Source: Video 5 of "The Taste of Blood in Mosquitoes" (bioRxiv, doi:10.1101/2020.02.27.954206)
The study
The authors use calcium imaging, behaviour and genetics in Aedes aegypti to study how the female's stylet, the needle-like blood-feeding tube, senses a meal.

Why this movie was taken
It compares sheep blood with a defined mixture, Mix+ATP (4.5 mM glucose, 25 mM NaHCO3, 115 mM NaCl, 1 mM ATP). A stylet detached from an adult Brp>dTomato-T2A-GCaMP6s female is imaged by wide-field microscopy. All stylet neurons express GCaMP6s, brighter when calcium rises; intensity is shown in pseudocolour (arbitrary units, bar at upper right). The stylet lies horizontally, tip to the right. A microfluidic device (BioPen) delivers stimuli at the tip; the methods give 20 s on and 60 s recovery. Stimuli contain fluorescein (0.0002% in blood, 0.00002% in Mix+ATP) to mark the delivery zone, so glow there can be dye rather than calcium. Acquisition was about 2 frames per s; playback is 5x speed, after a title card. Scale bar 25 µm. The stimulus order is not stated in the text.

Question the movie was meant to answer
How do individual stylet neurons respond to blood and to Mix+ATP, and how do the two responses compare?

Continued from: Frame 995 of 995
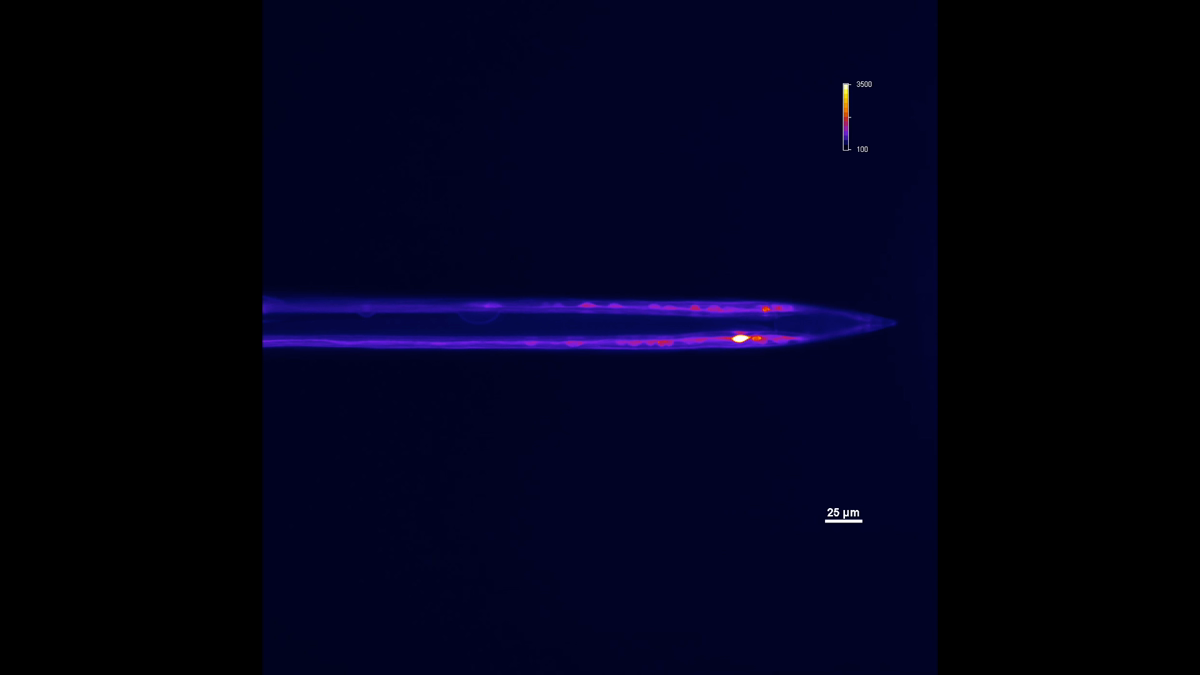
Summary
The stylet's sensory neurons turn contact between blood and the tip into calcium signals. Their somata sit in two rows along the side walls, and brightening strands suggest that active dendrites connect them to the tip. Frame 121 shows the resting state, with one soma already at display saturation. Blood arrives at 23.64 s (frame 235). Three somata of one row lead (frame 239), and within seconds at least six modest somata, about 135-250 µm behind the tip, brighten strongly in both rows. The brightest stay near the ceiling until delivery ends near 43 s, but others lose a quarter to a half of their rise while blood still flows. Most remain bright just after washout (frame 341), lose most of the excess in about 10 s, and rest until Mix+ATP arrives at 103.41 s. Largely the same cells answer within about 1-1.5 s (frame 649), hold more steadily until near 124 s, and recover with similar kinetics by the end, near 173 s. Calcium entry probably stops soon after the stimulus leaves, while pumps and exchangers clear the remainder. Dye stayed near the tip, and many neighbouring somata responded little, so dye, bleaching and a general fluid effect are unlikely explanations. In the same paper's Video 4, another stylet did not respond to water carrying dye.

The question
The movie answers this largely. Blood and Mix+ATP reversibly activate the same neurons: responders sit at identical positions in both (frames 331 and 743), including the soma about 25 µm behind the saturated cell, and recovery is similar. The opposite pair near the tip rises by at most about a fifth with either stimulus. The two responses differ within cells. That soma rises about 70% in blood and then sags by half, but at least 150% and steadily in Mix+ATP; several others also respond more strongly or sag less in Mix+ATP, whereas the cell ahead of the saturated soma responds about equally. The cells that reach the display ceiling with both stimuli cannot be compared. Order was fixed in this one stylet, although three successive blood deliveries in Video 4 gave nearly equal peaks, so simple carry-over between deliveries is not an obvious explanation. The movie also cannot show which ingredients drive each cell.

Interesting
1. The soma about 25 µm behind the saturated cell may be restrained by something in blood. It led the response, sagged during blood, rebounded for about 2 s as blood was withdrawn, and showed a strong, steady response to Mix+ATP. Adaptation alone would not predict the rebound. Confidence is moderate for the pattern, which neighbours do not share, and low for the cause; flow sensing could contribute. Reversing the order, adding plasma to Mix+ATP, and running buffer alone would test inhibition, preference and flow.

2. The cell just ahead of the saturated soma recovers fastest, undershoots (about 13% after blood, 6% after Mix+ATP), then creeps back. A soma touching it responds too but does not creep back, so these are probably two cells with different calcium handling. Confidence is moderate. Confocal imaging with the dTomato reference would separate them, and electrophysiology could detect an afterhyperpolarisation.

3. The strands near the tip brighten more gradually than the brightest somata with both stimuli, needing about 7-12 s to approach their peak against about 4 s. Dendritic calcium may accumulate separately, though trapped dye is possible: up to a third of their extra signal vanishes with the plume. Confidence is low. Omitting fluorescein and imaging dendrites and somata together would test this.

